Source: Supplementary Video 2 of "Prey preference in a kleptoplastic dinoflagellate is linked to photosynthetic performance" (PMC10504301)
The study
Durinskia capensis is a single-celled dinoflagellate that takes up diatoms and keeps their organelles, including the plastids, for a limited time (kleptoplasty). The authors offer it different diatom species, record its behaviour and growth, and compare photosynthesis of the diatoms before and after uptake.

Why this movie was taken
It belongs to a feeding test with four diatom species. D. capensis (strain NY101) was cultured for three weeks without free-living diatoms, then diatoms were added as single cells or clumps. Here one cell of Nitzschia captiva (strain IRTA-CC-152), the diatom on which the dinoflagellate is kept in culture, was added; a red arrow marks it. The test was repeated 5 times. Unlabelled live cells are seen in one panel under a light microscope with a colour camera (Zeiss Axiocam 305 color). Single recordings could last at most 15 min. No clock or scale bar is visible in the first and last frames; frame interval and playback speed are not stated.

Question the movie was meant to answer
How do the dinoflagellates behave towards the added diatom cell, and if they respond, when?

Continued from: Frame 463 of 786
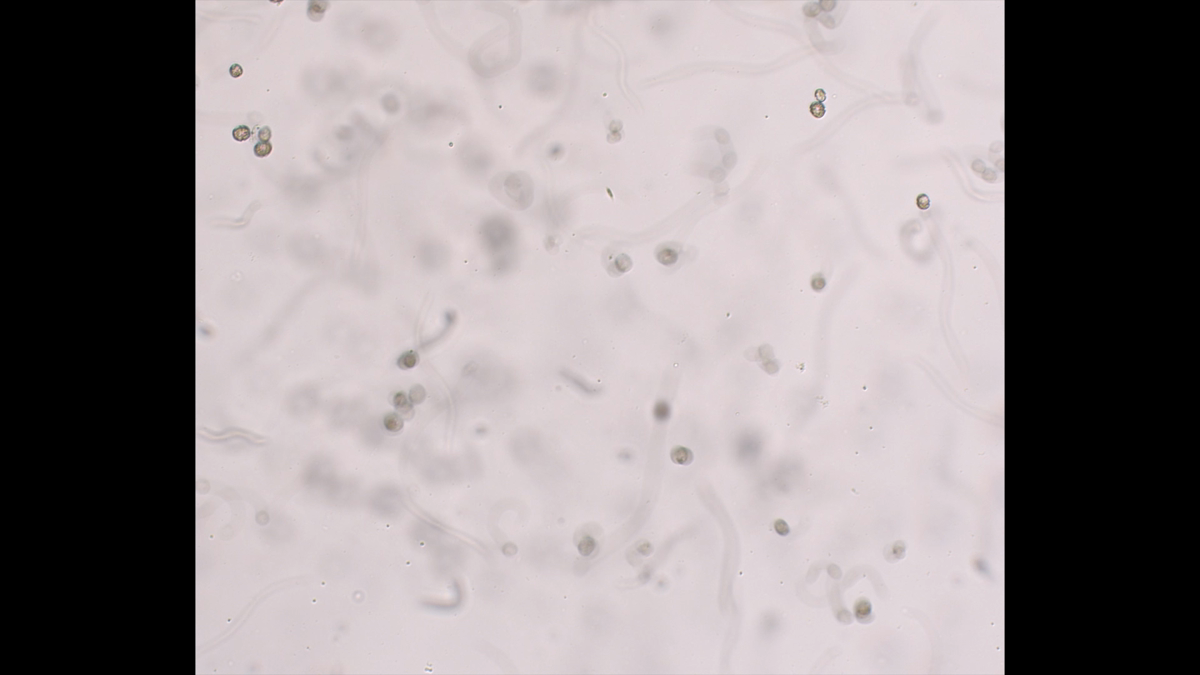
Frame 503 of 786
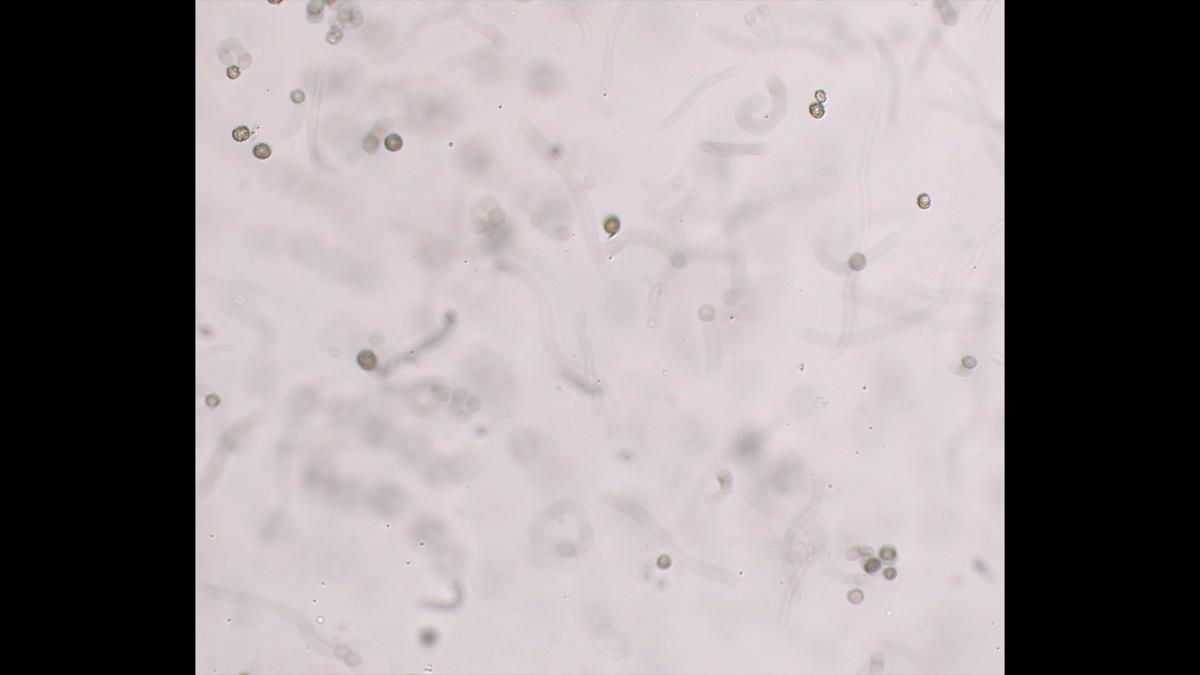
A dinoflagellate has now made lasting contact with the *Nitzschia*, the first holding response and probably the start of an attack. The diatom first glides steadily on in the direction it was already taking, by nearly two dinoflagellate widths, turning upright as it goes. Swimmers loop and pass within a few body widths, so the loose gathering around it persists. One pigmented cell then appears about a body width away, and in the next separate view it lies against one end of the diatom, whose outline is still complete beside it. From then on it stays there, partly covering the diatom, while the free end swings round, so the two cells probably move together.

The approach lasts only a view or two, so chemical guidance and chance collision both remain possible, although the earlier loitering favours guidance. In earlier work *D. capensis* attacked the margin of a diatom, pressing its ventral side against it before piercing it with the peduncle (PMC6642167). The position here fits that, but no peduncle is resolved. The hidden part of the diatom is overlapped, not swallowed.

Other swimmers pass without joining. The dispersed distant cluster meanwhile reassembles at nearly the same spot, favouring a local cue there.

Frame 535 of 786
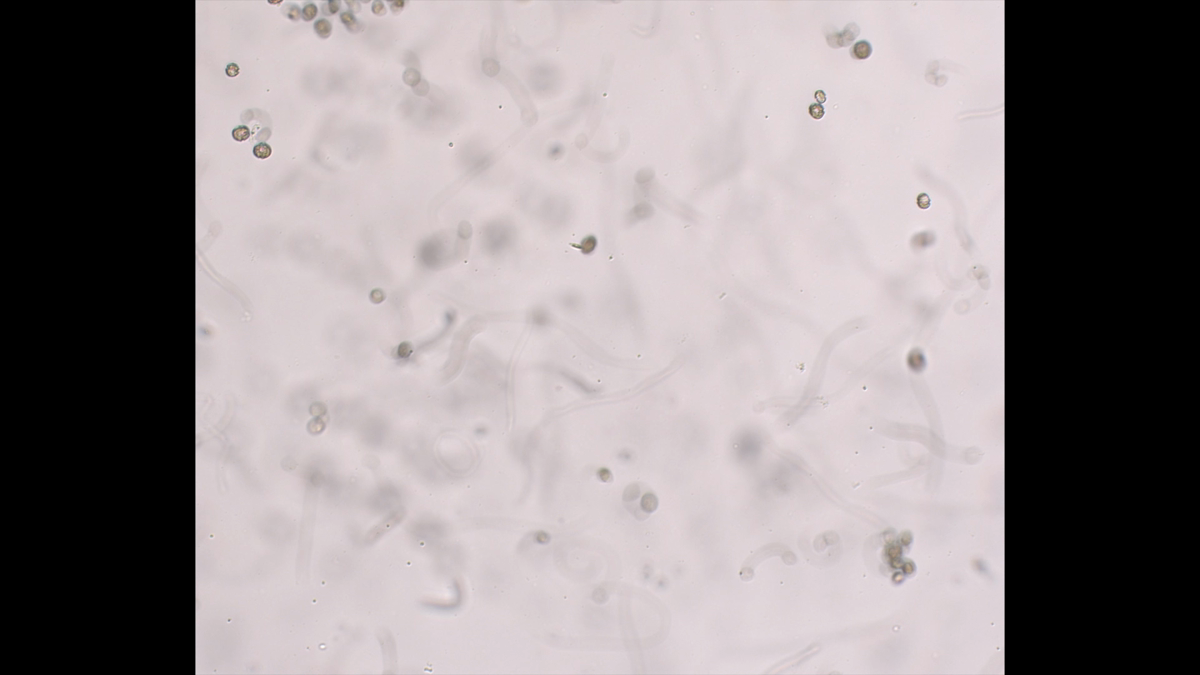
The dinoflagellate keeps its hold on the *Nitzschia*, and the prey is still entirely outside it. One end of the diatom stays at the predator's side throughout and the other swings round by roughly 65 degrees. The pair barely moves at first, then creeps between one and two body widths, roughly toward the diatom's side. Free dinoflagellates swim far faster, so the predator has probably braked its swimming to handle prey. Its flagella could be turning the pair, or the diatom may still be gliding and dragging its captor.

Midway and again near the end almost the whole diatom is exposed, still pigmented, with at most a narrow gap between it and the predator. Its earlier concealment was therefore overlap. A thin tether or the peduncle could bridge that gap, but none is resolved. Because *D. capensis* withdraws organelles and leaves the frustule (PMC6642167), feeding would show as pigment leaving the diatom, not as the cell vanishing inside the predator, and no clear loss is seen. The predator also goes from round to oval or tapered, by deformation or by turning.

One pigmented cell pauses several body widths away, then leaves, and none joins. Meanwhile, the distant cluster packs into a clump and the ring refills, so most gathering remains unrelated to this prey.

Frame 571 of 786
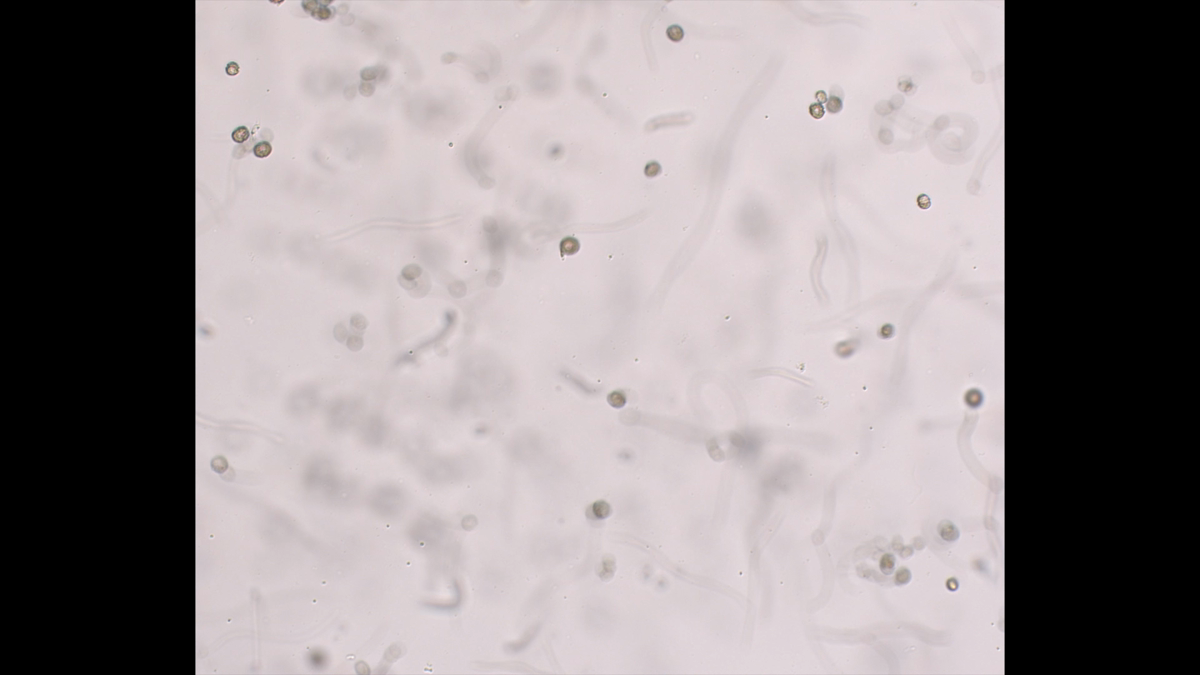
The dinoflagellate still holds the *Nitzschia*, and prey handling continues without visible feeding. The pair drifts about one predator width, mostly early on, then only jiggles in place while free cells cross the field, so the captor is still restraining its swimming. The diatom's narrow end moves from one side of the predator to its upper edge, and later points down along its flank, so the two cells are turning, probably by flagellar beating or by the diatom's own traction. Once it lies along the flank, the diatom hardly moves, which suggests that it has come to rest on the bottom while the predator rocks over it.

By the end the predator is rounder and only a short tip clearly projects. Overlap is the likelier reason, because the exposed length has varied with every turn and this predator is known to leave the frustule outside (PMC6642167).

Out-of-focus swimmers come within a few body widths, possibly at another depth, then leave; none joins, so a held prey has not visibly recruited others. Meanwhile the distant clump loosens to a few cells, and a swimmer settles beside the resting pair, again without obvious relation to the diatom.

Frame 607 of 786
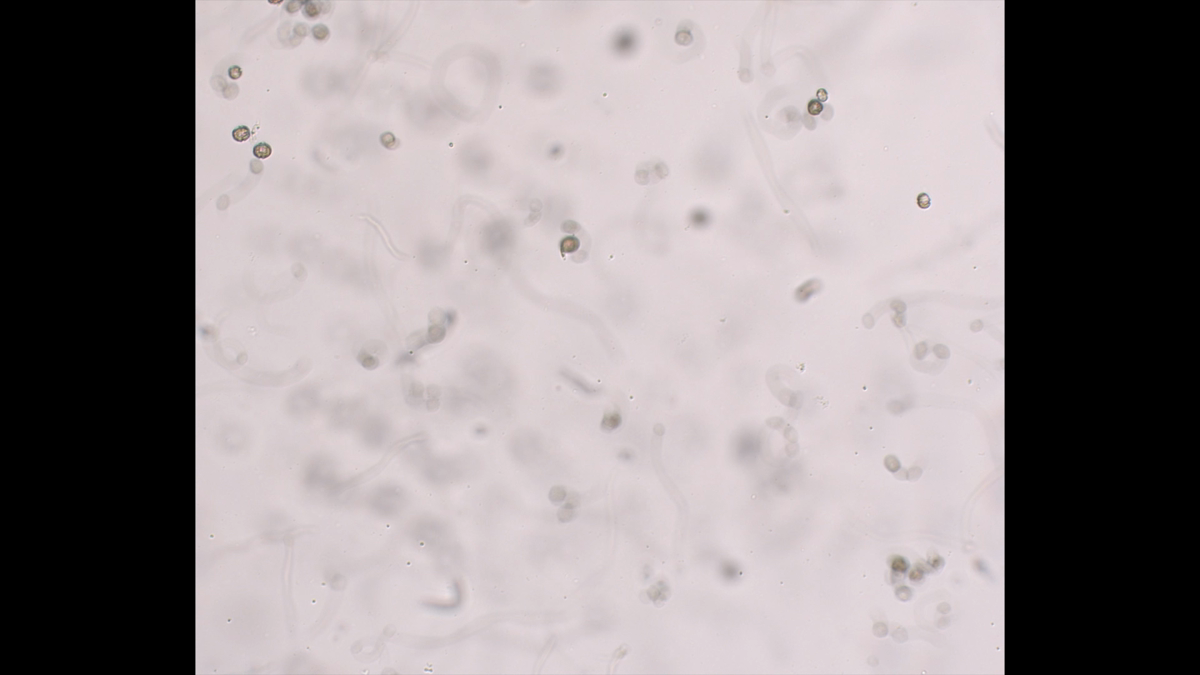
Other dinoflagellates now come to the feeding pair, the first sign that a held *Nitzschia* may attract more predators. Swimmers first pass within about one to two body widths, then one loops tightly against the captor. From midway on, one or more cells are beside it at each successive moment, and discs lie against opposite sides of it at the end. Motion blending could make one circling cell look like two or three, so this is close visiting, not yet a crowd.

A handled diatom may leak dissolved compounds that make passing cells turn back, which would explain why visits begin only well after capture. Against a prey-specific cue, swimmers also circle and touch the resting pair far from the diatom, and the distant clump tightens and loosens repeatedly.

The captor itself stays almost in place, and the diatom's short tip still projects along its flank. Uptake has therefore not visibly advanced, and no visitor clearly takes hold of the prey.

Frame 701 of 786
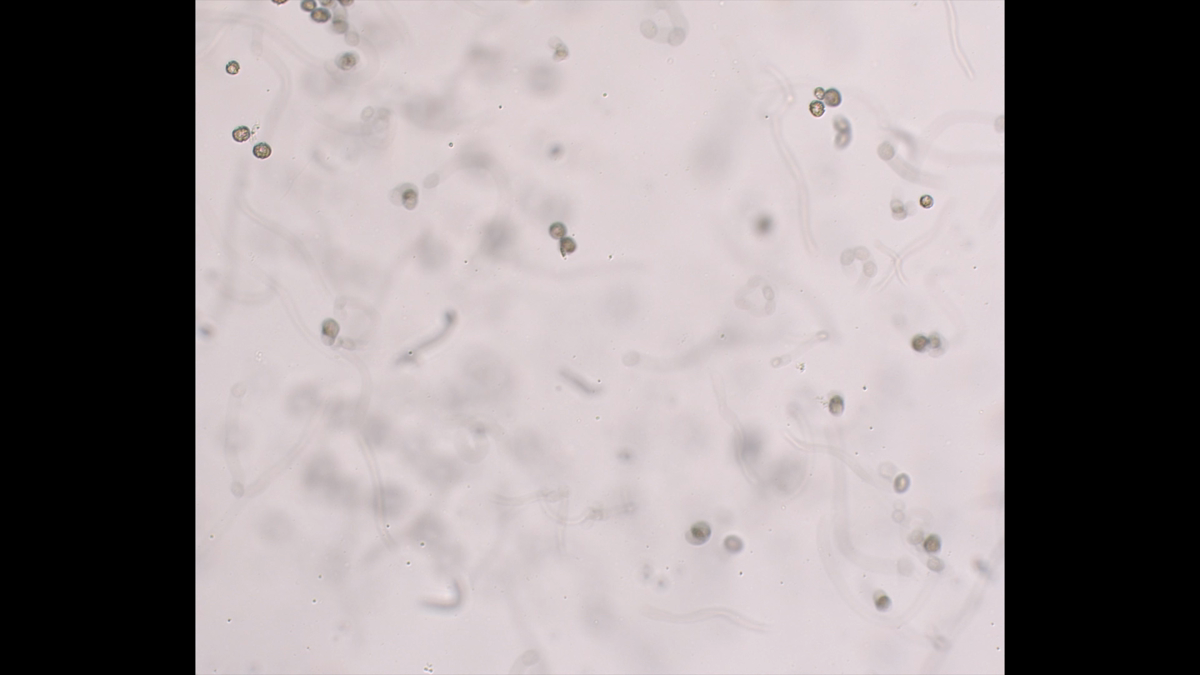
A second dinoflagellate settles against the captor early in this interval, so the brief visiting seen earlier has become a lasting contact. From then on one pigmented cell sits beside the captor at each successive moment, shifting slightly around its side as the pair stays almost in place. A free swimmer would cross the field in far less time, so the newcomer has probably slowed or stopped its swimming too.

The *Nitzschia* lies along the captor's flank on the side where the newcomer sits, and at times it is sandwiched between them. The newcomer may therefore be after the same prey: in earlier work two *D. capensis* attached to one diatom (PMC6642167). No link from it to the diatom is resolved, so retention by leaked compounds, cell–cell adhesion or mating-related pairing are also possible; two cells far from the diatom likewise stay close together through the later part of the interval.

The diatom itself stays fixed while both predators rock beside it, and at moments more than its tip is exposed, still pigmented. Feeding has therefore not visibly emptied it. No larger crowd builds around the pair, and the most crowded distant group thins late on, keeping recruitment to this prey modest.

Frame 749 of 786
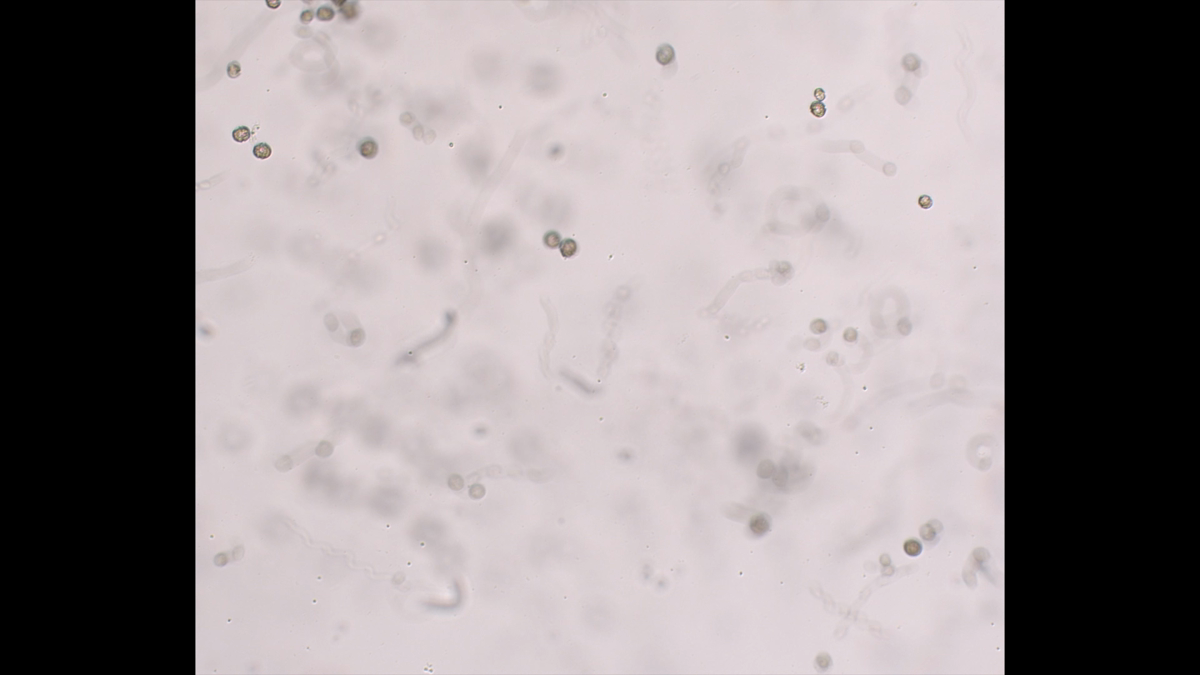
The captor and its companion stay together, and the *Nitzschia* is still outside both of them. Midway and late in the interval the captor tilts and shifts aside, baring most of the diatom beside it in the same place as before, with dark pigment still in it. Just before the end the captor rocks back over it and hides it again. The concealment is therefore overlap, and neither swallowing nor emptying of the prey is visible. Repeated rocking on one flank fits an attack that has not yet reached, or not yet completed, withdrawal of organelles through the peduncle.

The two dinoflagellates hardly travel, while the newcomer shifts around the captor from its upper side toward its flank, touching or nearly so, close to the diatom's upper end. That fits retention by a local cue, interest in the same prey, or adhesion. One blurred cell appears beside the pair midway, then is gone, so no crowd builds.

Elsewhere, swimmers again circle the granular specks: one lingers, others loop over the same patch, several bunch around both specks midway, then most disperse. This revives the debris-attractant idea I had weakened, with the cue perhaps intermittent, though cells attracting one another remain possible. More dinoflagellates thus gather there, briefly, than around the captured diatom.

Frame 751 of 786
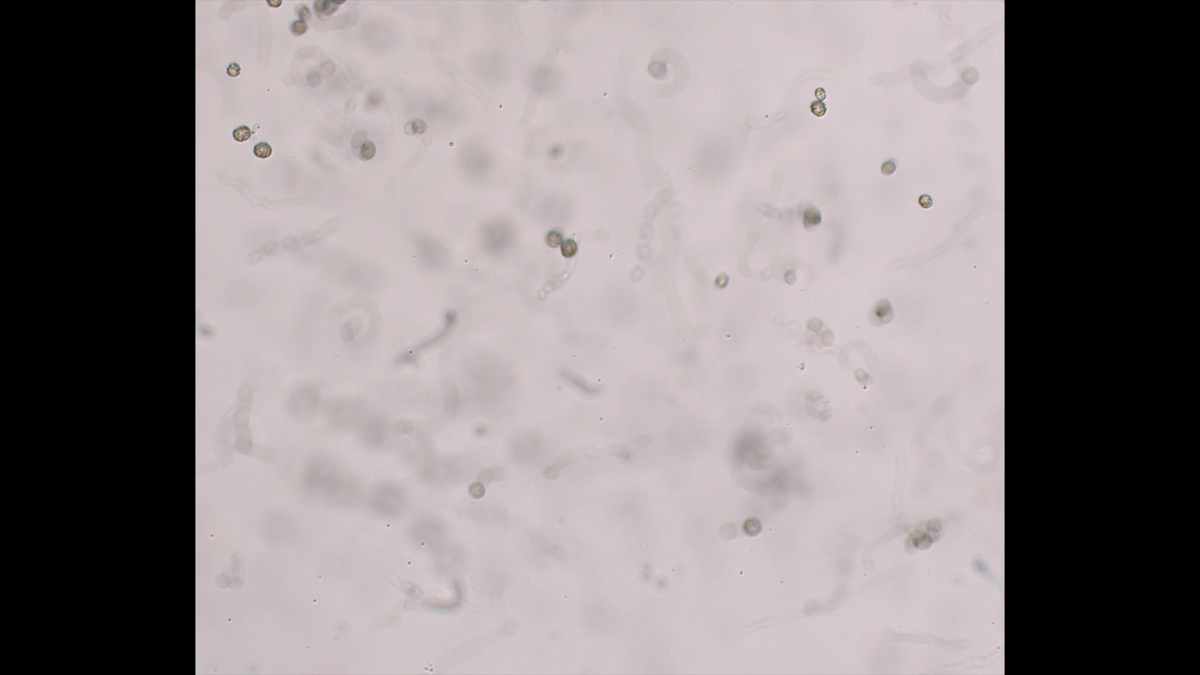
The captor and its companion still hold together almost without moving, while nearly every free swimmer has changed place in this brief interval, so their restraint is real. No separate *Nitzschia* tip stands out in either view, but the captor's flank keeps a straight, dark edge where the diatom lay exposed shortly before. That fits prey covered by the predator rather than prey taken in.

A swimmer has come right up to the pair: its chain of discs ends against the lower cell. It could be drawn by compounds leaking from the prey, but one approach may also be chance, and no third cell is clearly attached.

Gathering elsewhere turns over just as fast. The sharply outlined cells near the granular specks are gone, and fainter ones now lie close above one speck and over the other, while the two or three cells near the opposite edge from the distant ring have become a tight group of several. Quick replacement suggests repeated visits, with motion blending still inflating counts.

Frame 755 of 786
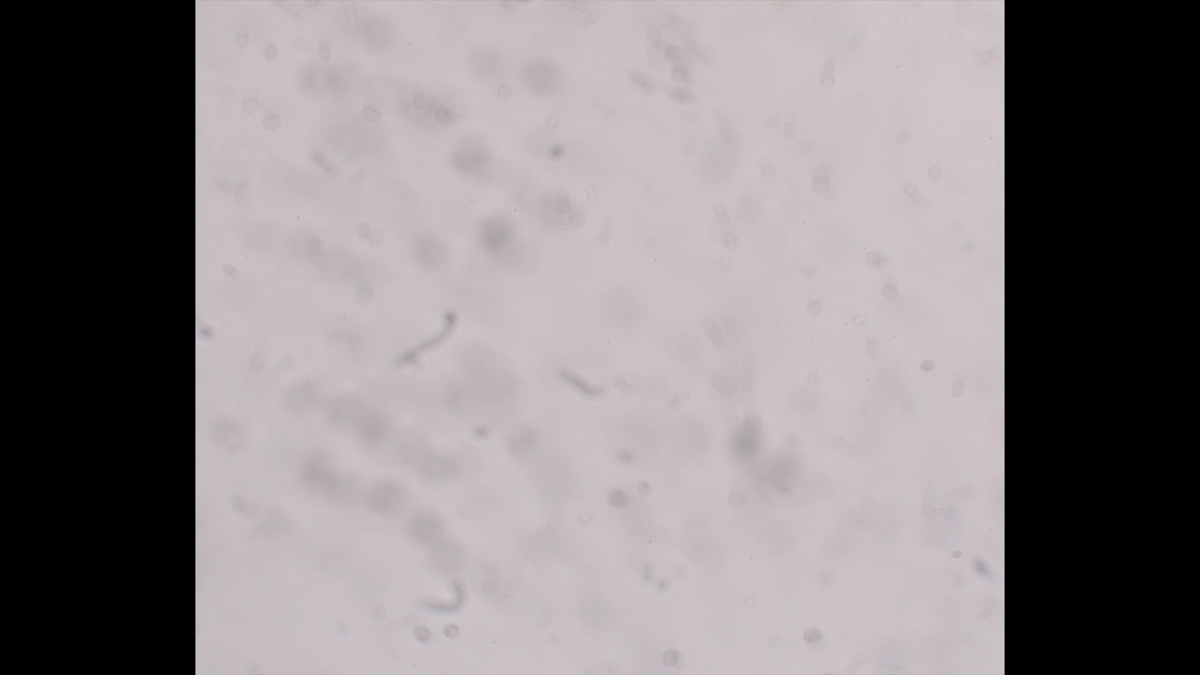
The dinoflagellates have not scattered or faded: the whole sample shifts, so this interval tells us little about feeding. The captor and its companion appear as two faint touching discs, displaced by one to two body widths in the same direction and by about the same amount as the resting pair and several single cells far away. Cells swimming independently could not keep this spacing, so the slide was probably moved, with motion blending paling every cell at once.

The two cells keep nearly the same arrangement through the shift, which fits continued contact, although it cannot separate adhesion from cells merely resting side by side. No *Nitzschia* tip can be made out, but at this faintness its absence says nothing about uptake. The swimmer whose track reached the pair is no longer traceable, so whether it stayed is unknown.

The few darker cells in new places are probably other dinoflagellates brought into view or swimming through, not recruits to the prey.

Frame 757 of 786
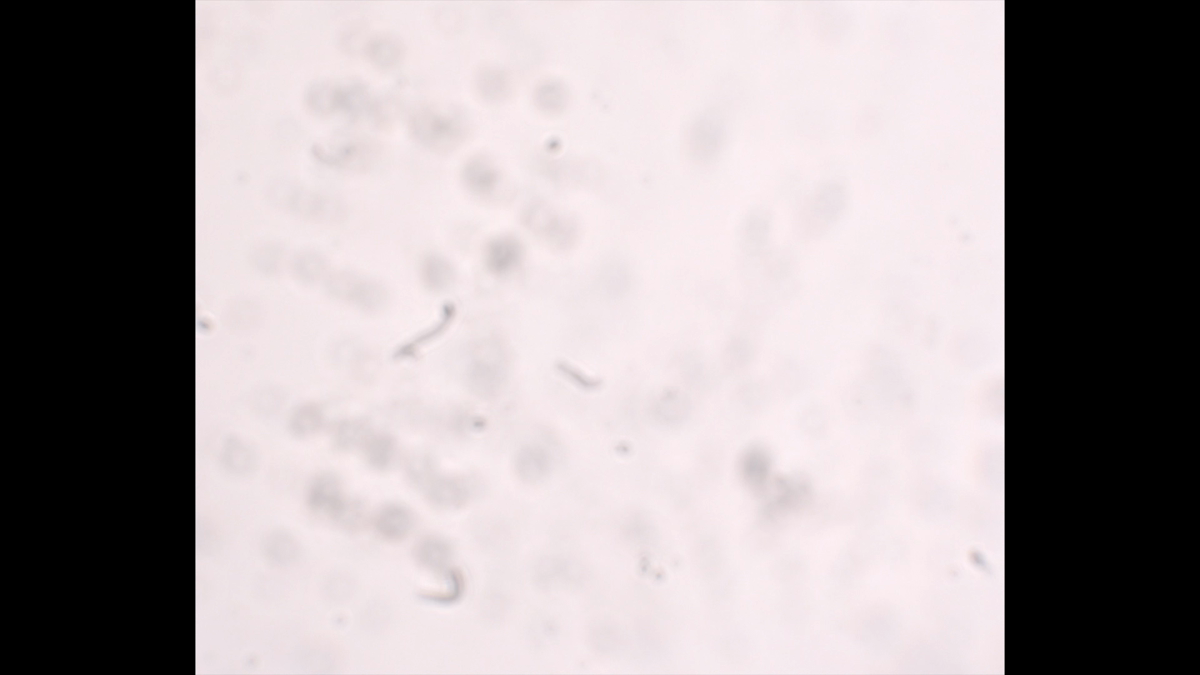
The dinoflagellates have dropped out of view rather than reacted, so this interval says nothing new about feeding. Every small, outlined cell disappears at once, including the two touching cells taken to be the captor and its companion. Swimmers could not all leave together when some had held position for so long. The light rises and fibres and specks sharpen, so the focus or light path has probably changed.

The large, blurred discs that remain are not an expanded or swollen population. Most slide together and keep their spacing, whereas free swimmers had rearranged within a similarly short span before. The same shadows and fibres have lain behind the cells in fixed places since the start, and they stayed put just now when all the cells shifted together. They therefore do not belong to the layer in which the cells live, and are most likely debris on another surface. The fibres and specks shift slightly the opposite way, which supports different depths. The fate of the *Nitzschia* beyond its last clear view stays unresolved.

